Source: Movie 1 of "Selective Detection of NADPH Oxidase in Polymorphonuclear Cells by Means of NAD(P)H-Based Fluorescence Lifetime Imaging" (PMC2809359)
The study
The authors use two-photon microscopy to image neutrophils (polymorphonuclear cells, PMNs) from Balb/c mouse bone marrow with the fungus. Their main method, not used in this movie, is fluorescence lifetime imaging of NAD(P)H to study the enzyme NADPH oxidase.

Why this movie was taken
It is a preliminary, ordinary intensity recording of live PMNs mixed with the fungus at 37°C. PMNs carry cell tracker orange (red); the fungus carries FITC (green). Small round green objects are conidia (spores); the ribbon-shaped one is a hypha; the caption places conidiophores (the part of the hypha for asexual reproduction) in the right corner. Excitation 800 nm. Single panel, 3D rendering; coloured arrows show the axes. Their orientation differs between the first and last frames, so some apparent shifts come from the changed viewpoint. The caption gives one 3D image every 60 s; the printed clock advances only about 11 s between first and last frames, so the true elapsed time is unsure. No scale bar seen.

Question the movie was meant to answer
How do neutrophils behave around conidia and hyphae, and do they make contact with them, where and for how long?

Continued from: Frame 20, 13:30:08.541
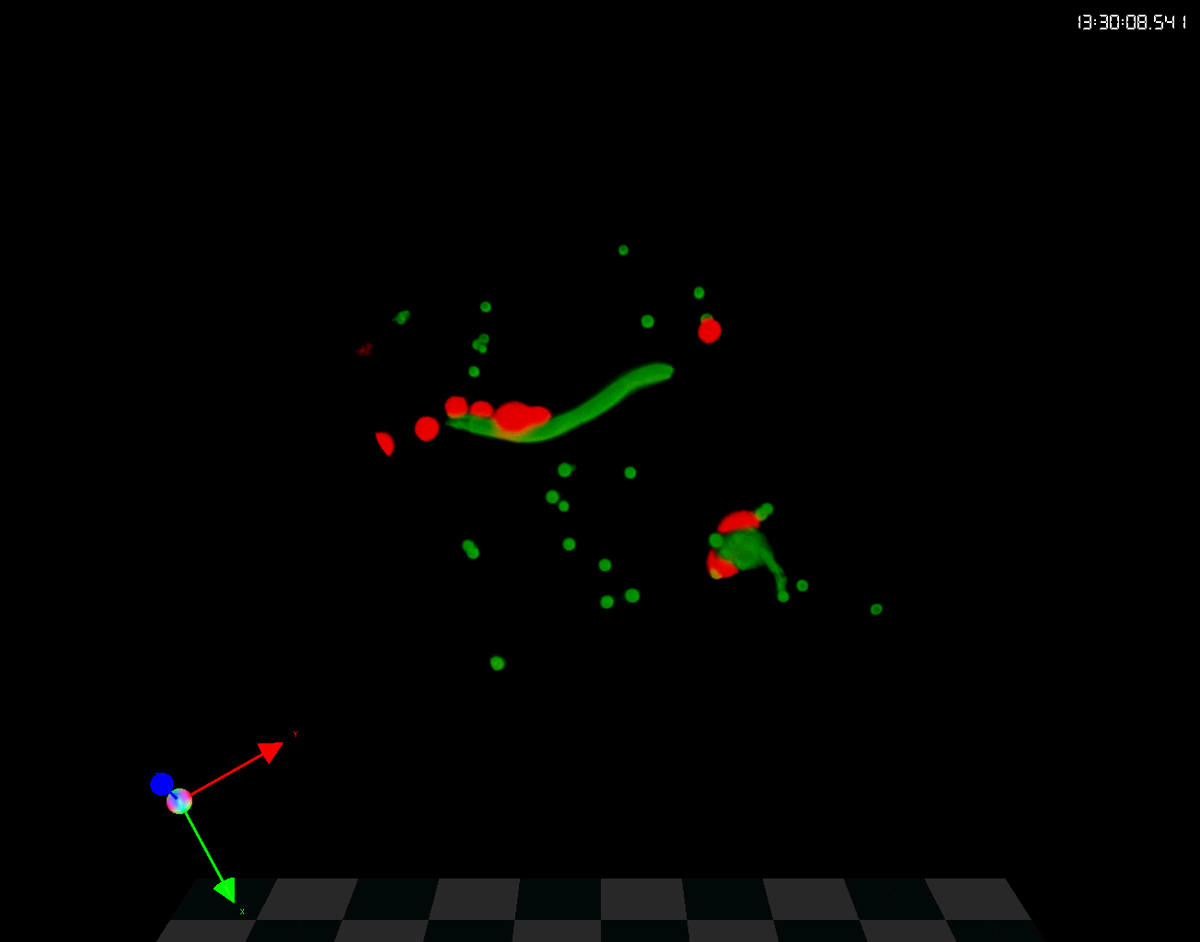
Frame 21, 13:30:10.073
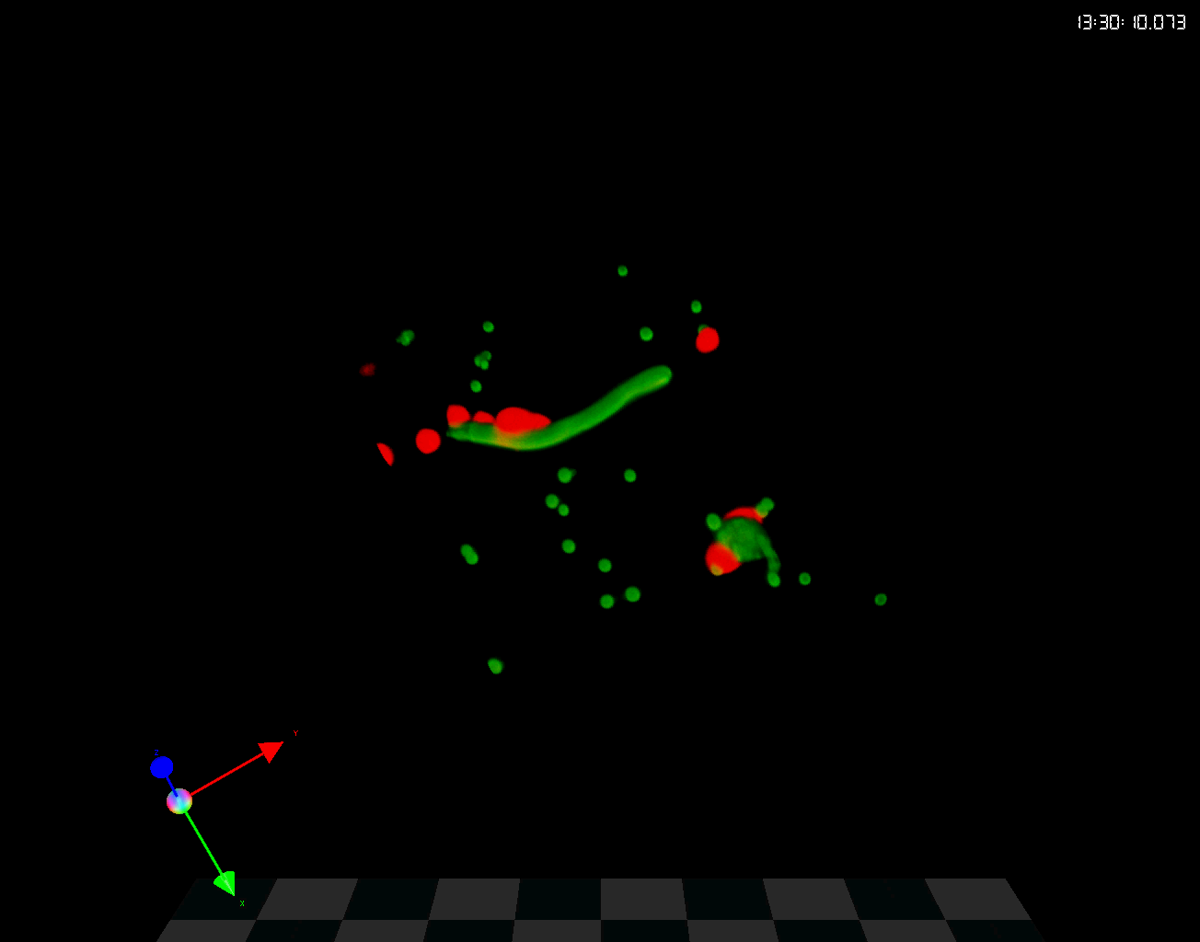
The lower PMN on the conidiophore is a full, rounded cell pressed against the head, and it may already carry a conidium. As the viewpoint tilts further, its body comes out from beside the head with a spore-sized patch of mixed signal at its outer margin, visible at both times. The patch could be an engulfed spore, one bound to the surface, or one overlapping in depth. Seeing the whole cell means its earlier crescent shape was at least partly the head hiding it, which weakens my idea of a shifting grip.

The upper PMN now shows mainly as a thin cap behind the head, with mixed signal where it meets the paired conidia. It was probably touching them already at this early stage, so their overlap later in the first pass need not mean a new capture. The conidiophore still turns: its stalk tip and bump move farther than nearby conidia.

The hyphal PMNs slip partly behind the wall, supporting attachment to one face. The faint PMN shifts with its neighbouring conidium, so no migration is evident.

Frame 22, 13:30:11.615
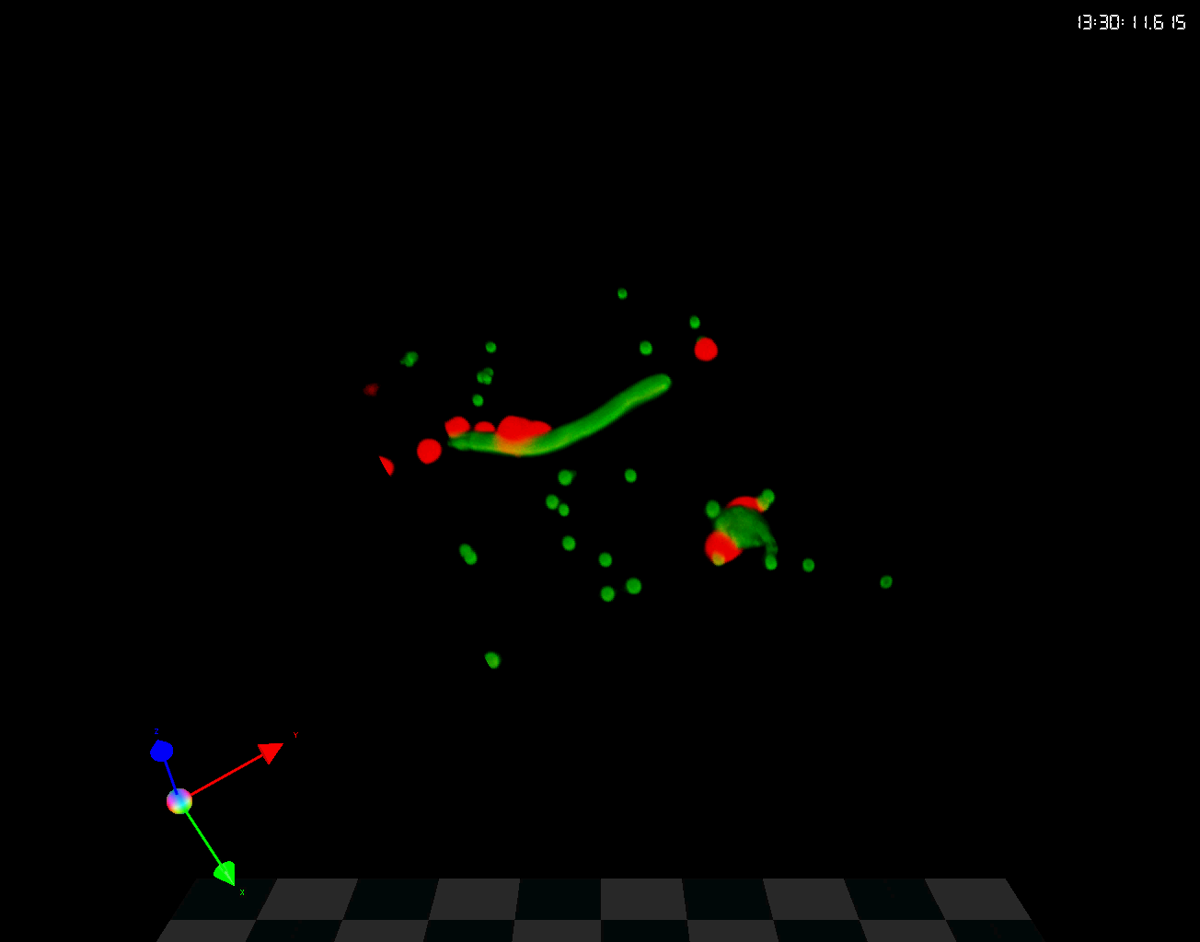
The lower PMN on the conidiophore probably has its spore-sized fungal object bound to its surface or inside it. As the view keeps tilting, objects at different depths shift by different amounts, yet the patch of mixed signal moves with the cell and stays near its outer margin. That makes a free conidium merely overlapping in depth less likely, but still cannot separate a phagosome from surface binding. The upper PMN similarly keeps its mixed-signal border with the paired conidia, supporting contact from early in the sequence.

The conidiophore turns slightly: its stalk tip moves toward the lower PMN while the adjacent free conidium shifts away.

Tilt carries the hyphal PMNs farther behind the wall, and mixed signal from the large mass now spans much of the hypha's width, as expected of cells seen through it from one face. The lone PMN now nearly hides its conidium, but tilt could do this without engulfment. The faint PMN still moves with its neighbouring conidium, so I see no migration.

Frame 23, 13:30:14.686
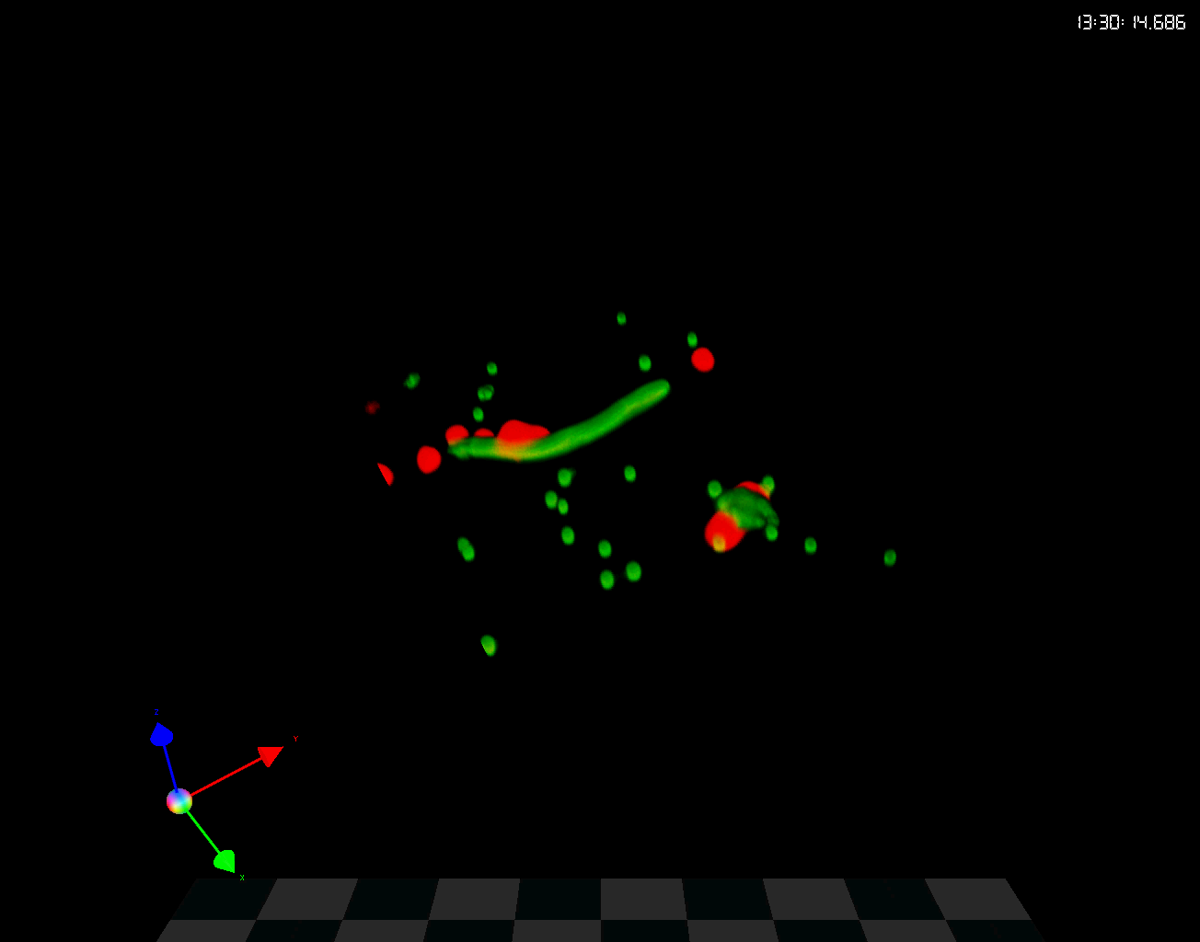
The upper PMN on the conidiophore is probably probing beneath the paired conidia. Its thin cap reaches just under them, and its leading edge shifts a little farther than the pair does. The first pass showed a pointed projection from this cell at the same place and the same clock time, so both views support a real protrusion. The cap's opposite end also withdraws behind the rising head, which makes the whole cell seem to slide; migration of the cell body along the fungus is therefore not shown.

The lower PMN keeps its spore-sized mixed patch at its outer margin, again favouring a bound or internalised object. More of its body emerges and it looks longer, but free conidia lengthen too, so axial blur argues against reading this as spreading.

The lone PMN now completely covers its conidium. The tilt carries neighbouring conidia the same way, so hiding is enough to explain it. The hyphal PMNs keep their one-sided contacts and the far half stays bare. The faint PMN still shifts roughly with nearby conidia, showing no clear migration.

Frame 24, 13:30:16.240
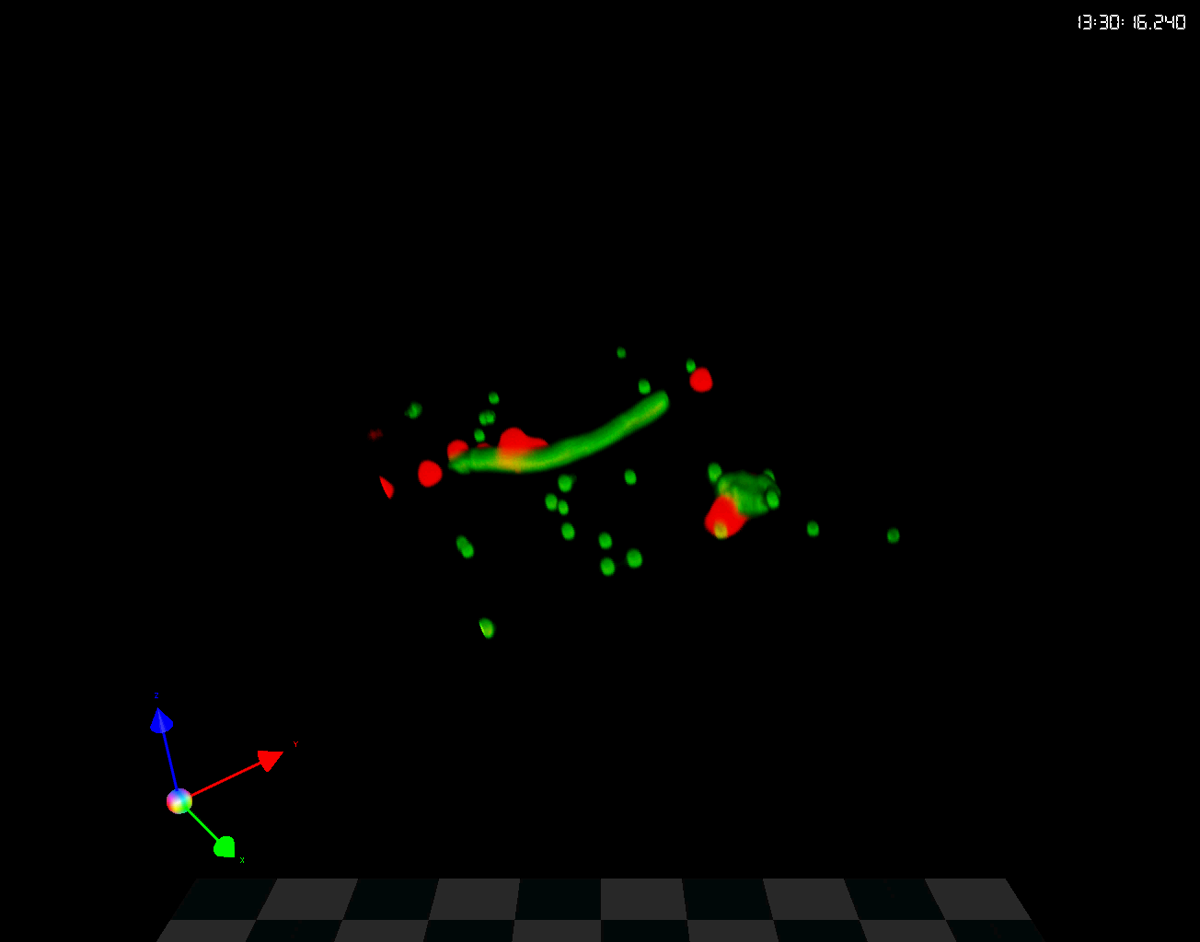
The upper PMN on the conidiophore has probably not let go, although it disappears from view here. The tilting viewpoint brings the fungal head in front of it, and the first pass showed it attached and rounding up at this same clock time. The paired conidia also sink behind the head, leaving only a rim. This places them on the same far side as the PMN, as contact would require. Its projection beneath them can no longer be followed here, but the first pass showed it withdrawn by now.

The lower PMN stays pressed against the head, and its spore-sized patch again keeps pace with the cell's outer margin. The conidiophore's stalk now points almost toward the viewer, so its blunt tip looks like a separate spore lying against the head. The first pass shows almost no sideways swing over this interval, so the tilt explains the change. The free conidium beside the stalk stays clear of the fungus.

The hyphal PMNs keep their one-sided contacts. Near the lone PMN, a second conidium appears closer, but tilt moves neighbouring spores similarly. The faint PMN still moves with its neighbouring conidium, so no migration is evident.

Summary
Neutrophils meet this fungus by adhesion. They can engulf a spore, but must attack a hypha from outside. At 13:30:05 PMNs already gripped one half of the hypha, the conidiophore and one lone conidium, and these contacts lasted to about 13:30:34. The conidiophore did most of the moving. Its stalk swung fast toward the lower PMN until about 13:30:10, then more slowly to the end, while nearby conidia held still. Adherent PMNs probably pulled it, though no force was measured. The upper PMN pushed out a brief projection beneath a pair of conidia at 13:30:14.686. From about 13:30:21 to 13:30:28 those conidia came to overlap the cell and then passed out of view. A faint PMN crept inward late by more than a cell diameter without reaching a target. The movie then replayed the whole sequence from 13:30:05 to 13:30:34 while the view tilted round to the far side. This added no new time, but it shows that hyphal PMNs lie against one face, that the lower PMN carries a spore-sized object throughout, and that a spore-sized patch of mixed signal remains to the end where the upper PMN meets the fungal head.

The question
Partly. PMNs do contact both fungal forms: one half of the hypha, the conidiophore head and a few conidia. Most conidia stay untouched. The 13:30:05 and 13:30:20.991 frames show the same contacts persisting, and the tilted 13:30:10.073 view supports close apposition. At 13:30:16.240 the upper PMN is hidden, but the later far-side views show it still attached. Contacts last the whole sequence, about 29 s by the clock or roughly 16 min at one image per minute. This is a minimum, because they began before recording and had not ended. Arrival at the hypha was not seen. Engulfment is unproven: the far-side views leave part of the lone conidium outside its PMN at the end, and the conidia that vanished at the upper PMN were at least partly hidden behind it. With few cells and these labels the movie cannot show killing or oxidase activity.

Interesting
First, the conidiophore turns while its neighbours stay still, so attached PMNs may haul targets too large to swallow. I am fairly sure of the turn, since both passes show it, but only moderately sure of the cause, because a loosely held piece could also tumble passively. Blocking actin or myosin II, or using killed PMNs, should stop it if the cells pull.

Second, PMNs on the conidiophore may also handle single spores: the upper one probes and stays in contact with conidia, and the lower carries a spore-sized object at its outer margin from the start. A cell held on a large target might therefore still bind or phagocytose spores. Confidence is moderate for contact and low for uptake. Quenching external FITC or adding a pH-sensitive spore label would separate uptake from surface binding.

Third, PMNs cluster on one half of the hypha, while two just beyond it do not approach. Exposed β-glucan may be local, or recruitment may have ended. The pattern is clear but from one hypha. Staining with soluble Dectin-1 and blocking the LTB4 receptor in longer recordings would test this.

